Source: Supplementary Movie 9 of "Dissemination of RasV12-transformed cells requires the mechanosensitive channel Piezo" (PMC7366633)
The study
The authors express oncogenic RasV12 in the intestinal stem cells and enteroblasts of the adult Drosophila midgut, follow how these cells behave in the tissue, and test what the mechanosensitive channel Piezo and the actin regulator cortactin do in them.

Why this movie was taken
It is the combined condition, RasV12 with piezo knockdown (RNAi line 8486) and overexpressed HA-tagged cortactin, all driven by esg-ts for 2 days. GFP (green), from the same driver, marks the manipulated cells; Piezo, cortactin and the visceral muscle are not labelled. A dissected posterior midgut from an adult female is filmed ex vivo by confocal microscopy. After a title card there is one panel, a projection of a 30 µm stack. The film covers about 4 h, with a clock (h:min:s) at top right. Scale bar 75 µm.

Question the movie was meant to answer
With cortactin overexpressed in RasV12, piezo-knockdown cells, how do the shape and position of the GFP-labelled cells behave over 4 h, and is any green material seen outside the gut?

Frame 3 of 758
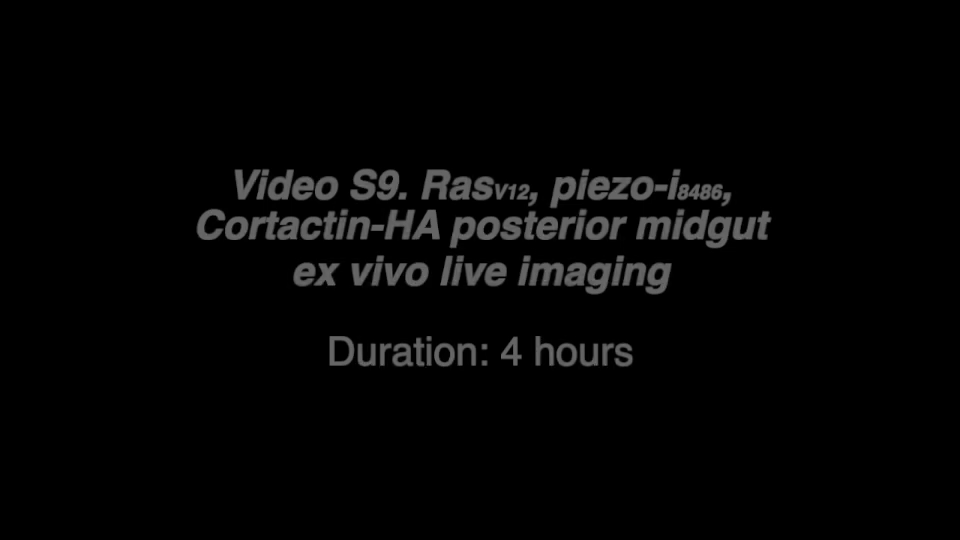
The adult Drosophila midgut is a tube of absorptive enterocytes and hormone-secreting enteroendocrine cells, renewed by intestinal stem cells. These sit basally against the basement membrane, with visceral muscle just outside it. A stem cell divides to renew itself and to produce progenitors such as enteroblasts, which mature into enterocytes. Here the temperature-controlled esg driver has switched on RasV12 in stem cells and enteroblasts for two days. Constitutively active Ras drives growth and MAPK signalling, and in other work it makes such cells leave the epithelium.

To leave basally, a cell would have to deform, breach the matrix and squeeze through muscle. Piezo, a stretch-gated cation channel, could turn that mechanical load into calcium entry, while cortactin stabilises branched Arp2/3 actin, the scaffold of protrusions and, in mammalian cancer cells, of matrix-degrading invadopodia. Knocking down piezo while supplying extra cortactin therefore asks whether cortactin can act downstream of, or bypass, the channel. GFP will report the shape and position of the manipulated cells, but not Piezo, cortactin or muscle directly.

The frame is still the title card, naming the genotype and the 4 h duration, so no tissue is visible and the cells' starting state cannot yet be judged.

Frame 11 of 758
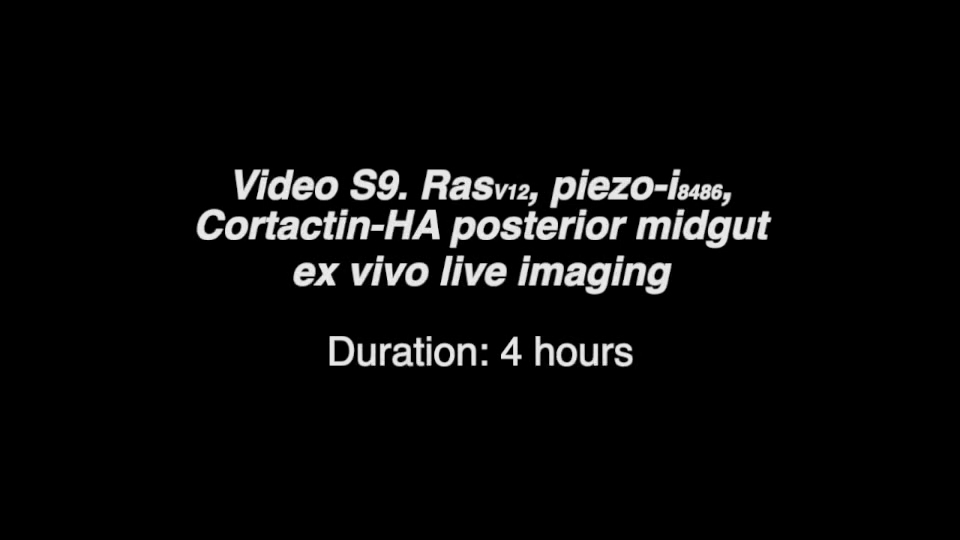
The midgut has not come into view yet: the title card has only finished fading in, so no cell, GFP signal or clock time can be read, and nothing about the RasV12, piezo-knockdown, cortactin-expressing cells can be concluded from this interval.

When the tissue appears, its first state will matter, because these cells have already had two days of transgene expression before dissection. Any protrusions, clustering or GFP-positive material beyond the gut's outer edge at the start would have arisen before filming, and only changes from that baseline can be credited to the 4 h of imaging. The gut is also cut from its nerves and circulation, though its visceral muscle can probably still contract, so whole-tissue shifts will need to be separated from individual cells moving relative to their neighbours.

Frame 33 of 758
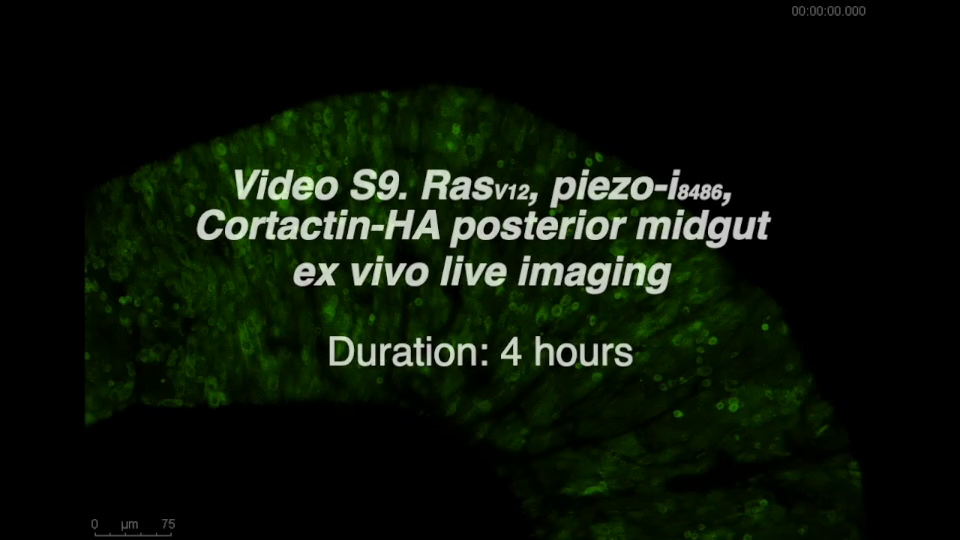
At clock zero the RasV12, piezo-knockdown, cortactin-expressing cells already crowd the wall of this curved midgut. In a normal gut, esg-positive cells are scattered singly or in small nests among unlabelled enterocytes, so this density fits two days of Ras-driven growth and division, probably with GFP persisting in some maturing progeny.

The cells come in two broad forms. Many are rounded, with GFP in a rim around a dimmer centre, perhaps cytoplasm around a nucleus or vacuole. Others are drawn out across the tube, roughly around its circumference. Circular visceral muscle runs that way, so muscle or tissue folding may be shaping or aligning them, though active elongation by the cells is also possible.

The gut's outer edge looks continuous, with no clear GFP-positive material beyond it, although the fading title makes faint fragments easy to miss. This is a starting state only; no movement or shape change can be judged yet.

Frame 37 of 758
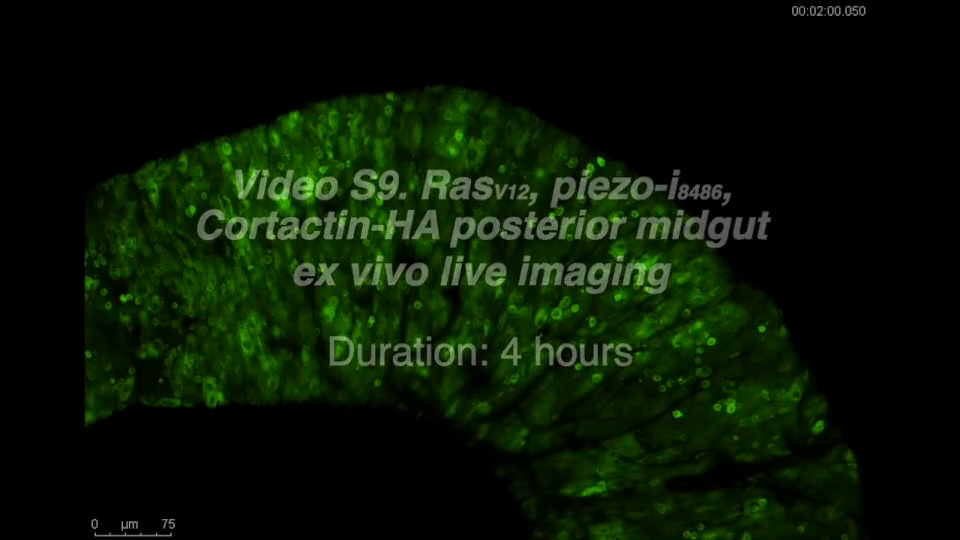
Over these first two minutes the manipulated cells hold their places and shapes. The same rounded cells, elongated cells and small groups can be matched one to one, and the gut wall shows no obvious contraction. The apparent rise in GFP is the title fading out, not new expression.

The clearer view strengthens the baseline. In the curved limb of the gut, away from the straight arm, small round cells lie singly, in pairs or in a short row, and a fine GFP-positive strand, roughly 15-20 µm long, runs from an oval cell toward one end of such a row. It was there at the start, so it could be a thin protrusion made before filming, the kind of actin-based process cortactin might support, or just a stretched cell edge flattened into the projection. Unlabelled dark clefts running across the tube are probably tissue folds, though muscle or trachea could contribute.

Brightly labelled cells sit right at the outer curve, but I see no clear GFP-positive material beyond it. Two minutes is too short to judge whether cells are migrating or leaving.

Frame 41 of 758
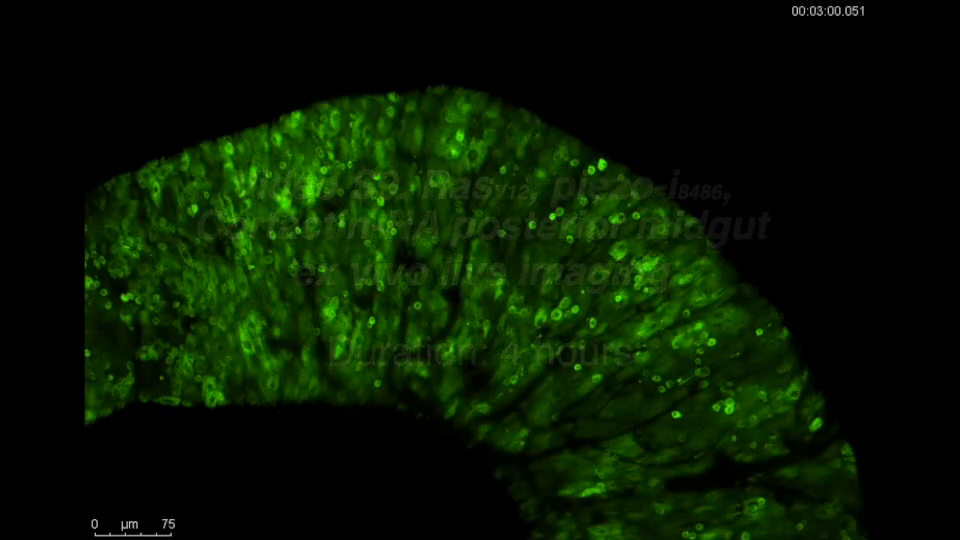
The manipulated cells stay put over this further minute. The small round cells, the pairs and the fine strand between cells in the curved limb all keep their places, so the strand is at least not a passing flicker. The gut wall shows no clear contraction, and the brightening is still the title clearing.

With less text in the way, GFP-positive cells appear to fall into different sizes. Many compact round cells are only about 7-10 µm across, which suits stem cells or enteroblasts. A few larger profiles with wide dim centres, such as one near the top of the bend, are probably progenitors enlarging toward enterocytes and still carrying GFP, although Ras-driven growth or several cells overlapping in the projection could look similar.

The outer edge is now easier to read, and bright cells near it remain within the gut outline. I see no clear GFP-positive material outside, but three minutes says little about slow migration or basal exit.

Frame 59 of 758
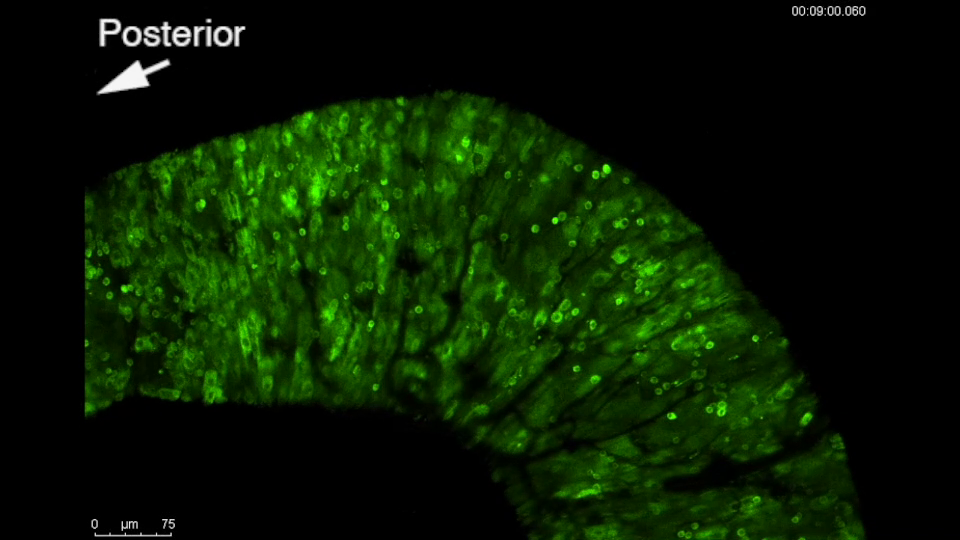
The manipulated cells keep their shapes and neighbours over these six minutes, while the gut wall carrying them slowly deforms. Bright pairs and rounded cells along the bend are displaced by roughly 5 to 10 µm together with those around them. The shift differs by region, with cells on the outer anterior side moving inward while those at the top of the bend slide slightly along the tube. Such shared movement probably reflects slow visceral muscle tone or the explant settling, so it is not evidence of cell migration.

The new label puts posterior at the straighter end, so the curved limb is anterior. The fine strand there is still in place between the oval cell and the round group, neither longer nor shorter. It exceeds the 1-8 µm protrusions measured on presumed gut stem cells in other work (PMC6874589), but a stretched cell edge remains possible.

At the outer posterior edge, a tiny GFP-positive fleck projects from the outline, and a fainter bead a few micrometres across hangs from the inner edge of the same arm. Both are much smaller than a cell and could be protrusions, fragments or debris. I see no whole cell outside the gut.

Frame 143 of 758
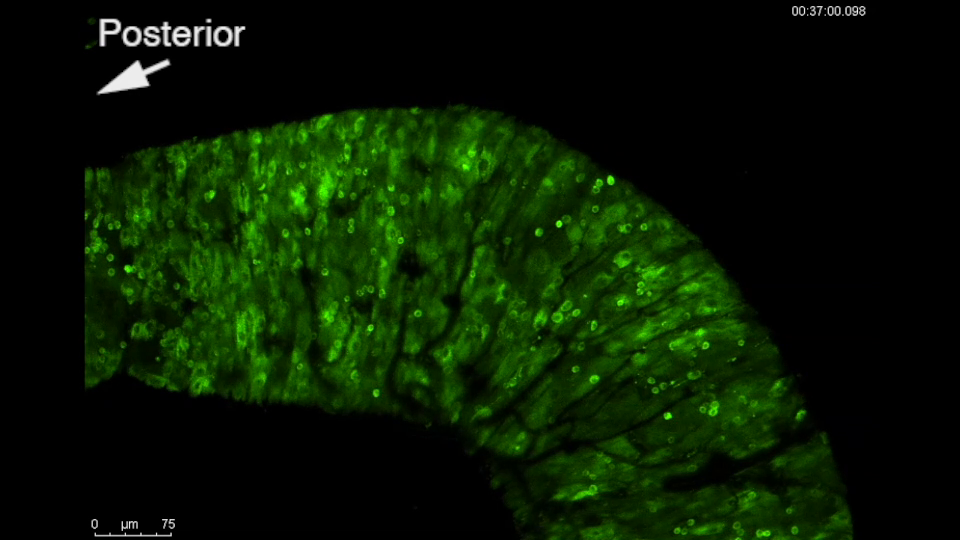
The whole gut wall deforms over these 28 minutes, carrying the manipulated cells with it rather than letting them migrate through it. The posterior arm swings toward the outer curve by about 20-25 µm, while the top of the bend sinks inward by roughly 10-15 µm. The transverse clefts sharpen on the anterior side. This slow, continuous opening of the bend is probably visceral muscle tone shifting or the explant relaxing; focus drift could also sharpen the clefts.

Within that moving sheet, the bright pairs, small round cells and elongated transverse cells largely keep their neighbours and shapes. Cells with piezo knocked down and extra cortactin are therefore not visibly rearranging on this timescale. Toward the end, one of the bright cells at the outer curve is briefly recorded twice, as a local twitch of the wall during a stack would do.

The fleck at the outer posterior edge persists and travels with the wall, so it is probably attached rather than drifting debris. The bead on the inner edge also persists, and a few more tiny beads become visible along the inner bend; they could be blebs, vesicles or material rolled into view. Faint fluorescent material also appears well outside the gut, partly behind the posterior label. It could be another gut loop or loose tissue entering view, and no cell is seen leaving to produce it.

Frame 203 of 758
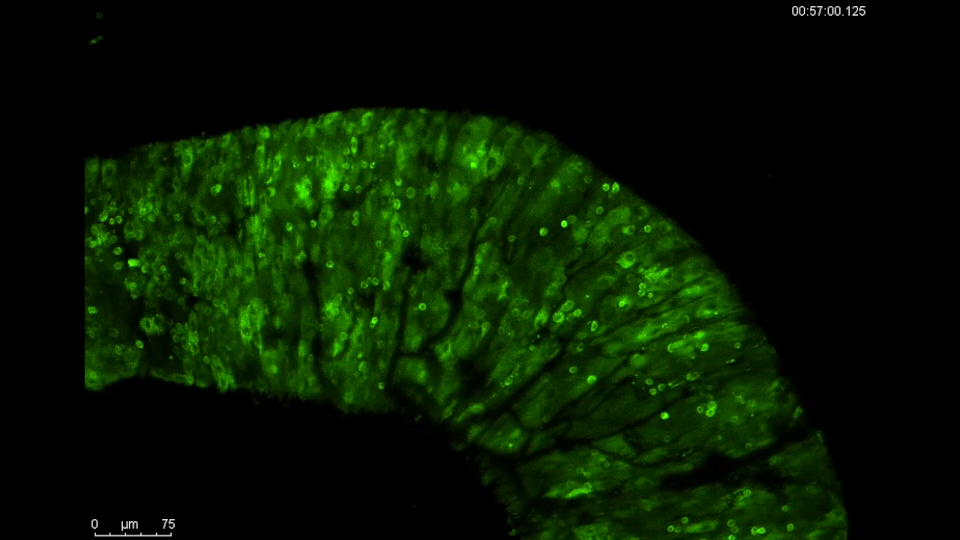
The explant keeps opening its bend, but more gently. Over these 20 minutes the outer posterior wall moves about 8-12 µm at the border and much less toward the bend, while the anterior arm shifts inward by roughly 5 µm. A slowing movement shared by so many cells fits gradual relaxation of the tissue, or muscle tone nearing a new balance. On top of it, round cells at the outer curve jump across the tube and return within a stack or two, sometimes recorded twice, which suggests that the living visceral muscle has begun to twitch there.

Across the face of the gut, rounded cells, pairs and short rows keep their shape and spacing. The inner edge of the posterior arm is less quiet: by about 0:50 small GFP-positive beads a few micrometres across stand out just below it. They could be blebs or shed vesicles, or edge material exposed as the wall lifts. The tiny fleck on the outer posterior edge also persists.

With the label gone, the material beyond the gut resolves as two small, roughly cell-sized GFP-positive objects, one elongated and one a faint ring, over 100 µm away. They shift the same way as the nearby wall but only about half as far, so any link to it is loose. They could be cells that left before filming or part of another organ; their origin was not captured.

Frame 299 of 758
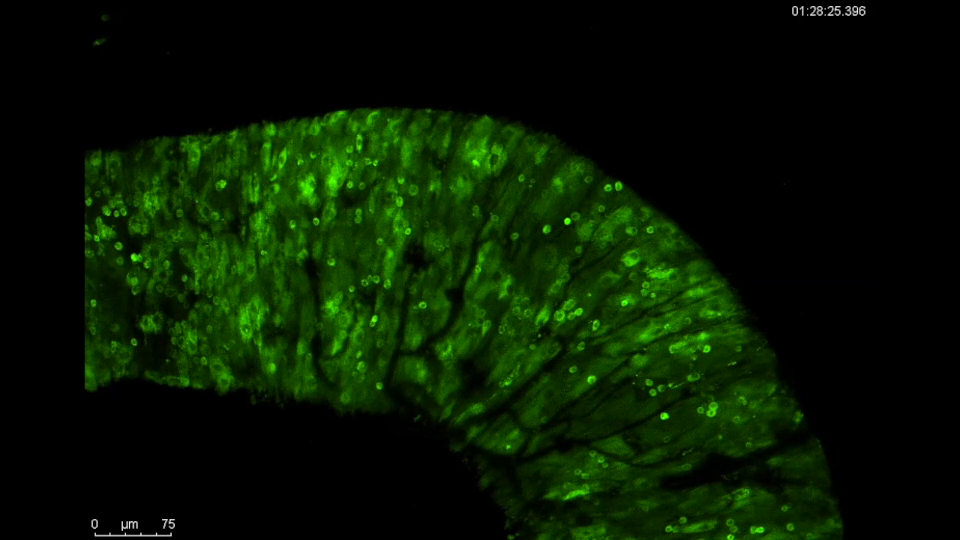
The explant is still relaxing, and more slowly. The outer posterior wall moves out by another 5-8 µm in 31 minutes, the far anterior edge moves in by about 5 µm, and the cells around the middle of the bend barely move. Fading muscle tone or passive settling would both fit. The outer curve keeps twitching: every few minutes its round cells jump across the tube by about 10-15 µm or are recorded twice, then return, which is too fast and reversible for division or migration.

The RasV12, piezo-knockdown, cortactin-expressing cells mostly keep their neighbours, and the round and transversely elongated forms both persist. In the posterior arm a very bright body keeps two unequal lobes, probably two touching cells. The clearest local change is at this arm's inner edge, where the few beads become a small cluster of separate round, partly ring-like bodies about 4-7 µm across. That is the look of membrane blebs or large vesicles on the basal side, though slight rolling of the edge could also expose them. The round cells newly visible at the posterior border are probably carried into view by the tissue.

No whole cell leaves the gut. The two outside objects remain, but they drift along the gut and slightly toward it while the wall moves outward, so they may be only loosely held.

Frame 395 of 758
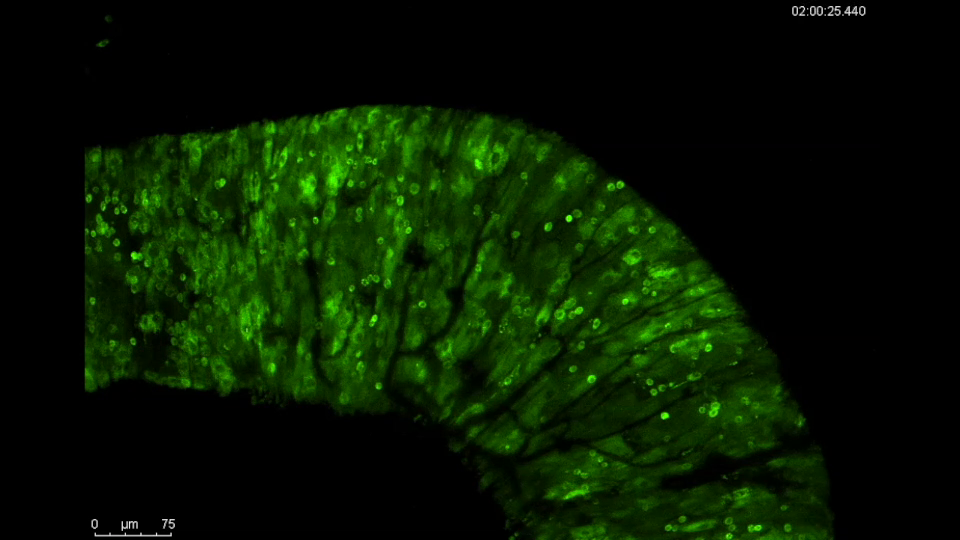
The explant has nearly reached mechanical balance, and its manipulated cells stay where they were. Over these 32 minutes the outer posterior wall moves only about 2-3 µm, while the far anterior edge still draws inward by up to about 10 µm. Residual muscle tone would fit a shift confined to one end.

The exception is the outer curve of the bend, where a pair of round cells and a few neighbours keep being pulled across the tube, or recorded two or three times over, and then return. This happens about eight times, each lasting one or two stacks, while cells deeper in the bend stay still. Reversal within a minute or so argues against division or migration; a local twitch of visceral muscle, caught while the stack is being acquired, fits best. In other work explanted midguts also keep peristaltic activity (PMC9578704).

Elsewhere, round and elongated cells keep their neighbours, and the two-lobed posterior body is unchanged. The cluster on the inner edge of the posterior arm has grown to about six or seven round bodies, each roughly 4-7 µm, so small GFP-positive material is accumulating or being exposed on the outside of the epithelium even though no whole cell crosses. The two outside objects drift only about 3 µm. Blebbing or vesicle release by cortactin-supplied cells is a reasonable guess, but no single bead is clearly seen pinching off.

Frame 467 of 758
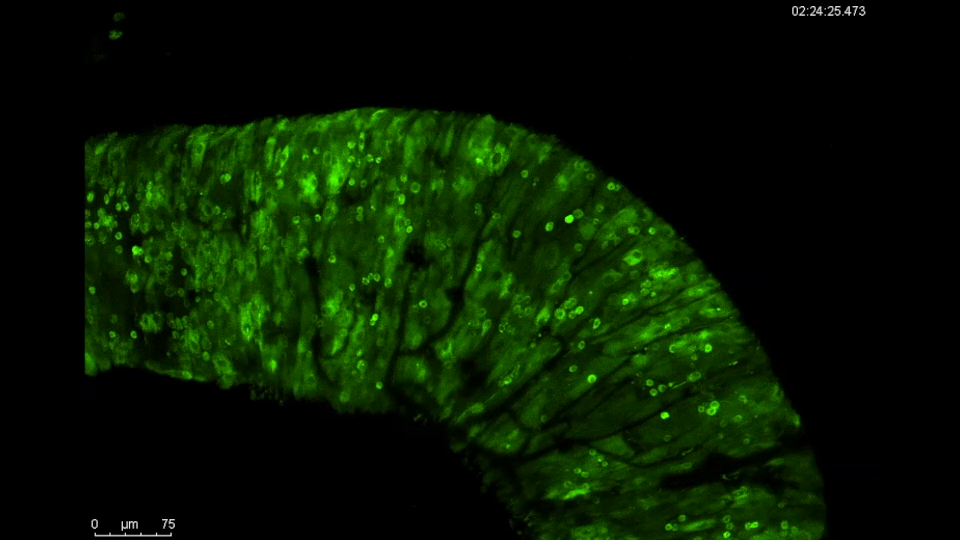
The posterior gut wall shifts abruptly after some 20 minutes of near stillness. Within the last minute its outer edge moves outward by about 8-15 µm and its inner edge follows by about 10-15 µm, while cells on the face between them move only about 2-6 µm and a strip of transversely ridged wall appears at the outer border. That unevenness suggests the tube is bending and rolling slightly, probably through a visceral muscle contraction or sudden slippage of the explant. The middle of the bend stays put, so a whole-stage shift is unlikely.

The manipulated cells ride this movement passively: the bright lobed posterior body, nearby round cells and elongated cells keep recognisable neighbours. Of the pair at the outer curve, which still twitched earlier in the interval, the member nearest the rim dims in this same minute while its partner stays bright, so it is probably turning out of the imaged depth.

The cluster of small round bodies on the inner edge moves with the wall and stays intact, so it is held to the tissue. The two outside objects jump roughly 15 µm in the same minute. This restores some support for a mechanical link to the gut, though fluid flow could move both. No cell visibly exits.

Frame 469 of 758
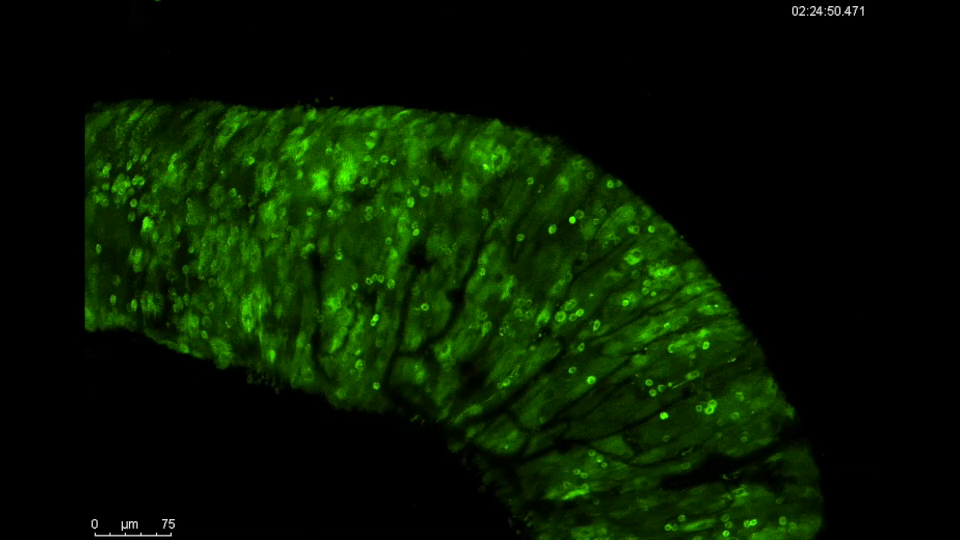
The posterior arm now swings sharply toward the outer curve, continuing the bending of the previous minute. Between these two stacks its outer edge moves about 35 µm and its inner edge about 45 µm at the posterior border, while the cleft partway along the arm and cells around the bend barely shift. The tube stays almost as wide, so this looks like pivoting and shear rather than circular constriction. A burst of longitudinal visceral muscle contraction or release of a snagged explant would fit; the muscle is unlabelled, so I cannot separate them. The clock steps by 25 s here instead of a minute, as at 1:12, which suggests a new recording block, so the true speed is uncertain and handling cannot be excluded.

The bright lobed body travels roughly 30 µm with its neighbours, and transversely elongated cells near the outer edge tilt obliquely. That is passive distortion, as is the bunching of round cells, and movement during the stack may add smear. A speck outside the gut stays exactly in place, so the stage did not shift.

The outside objects move off in the same direction and nearly leave view, strengthening a mechanical or fluid link to the gut. Two tiny flecks, about 3-5 µm, appear just beyond the outer edge, where none was visible a moment before. They are too small to be whole cells and either rolled into view or came loose.

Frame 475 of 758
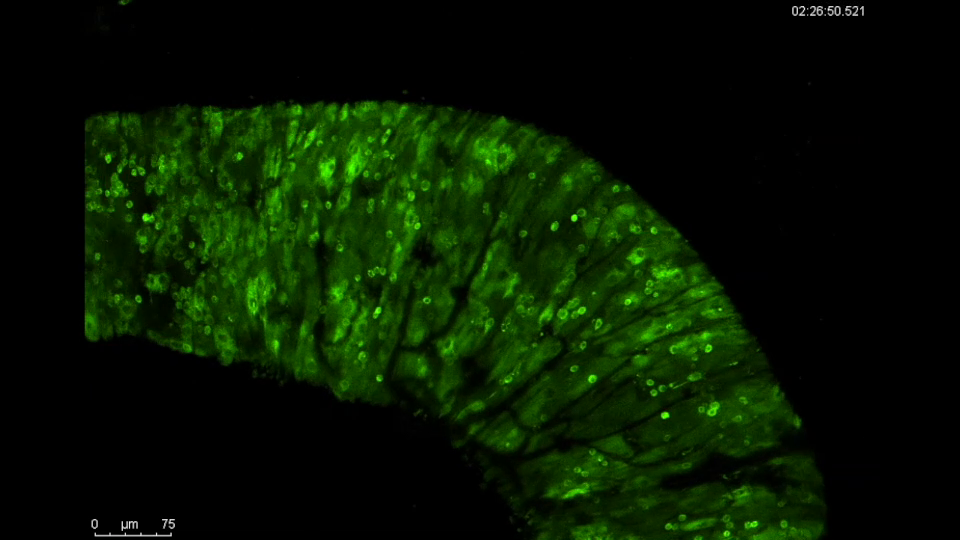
The posterior arm rolls and then partly springs back, so the sharp swing of the previous interval is at least partly reversible. During the first minute its edges hardly move, while cells on its face, including the bright lobed body, shift outward by about 15 µm, as expected if the tube turns about its long axis. In the next minute the edges and these cells return roughly 10 µm toward the inner side. Muscle relaxation or elastic recoil of the tethered explant would fit.

The obliquely stretched cells along the outer posterior edge give way to a more rounded or transverse pattern. Some strain has probably been released, but rolling also brings different wall into the projection. The extra round cells and clusters on the posterior face are therefore better read as exposed than newly divided, since two minutes is too short for such an increase.

Around the bend, cells keep their neighbours. The outside objects begin to re-enter view, again suggesting mechanical or fluid coupling. The two flecks at the outer edge travel about 75 µm along it toward the anterior side, keeping their spacing, while the wall beneath moves far less. They are therefore loose particles carried by fluid, perhaps shed vesicles or debris shaken free by the roll. No cell visibly exits.

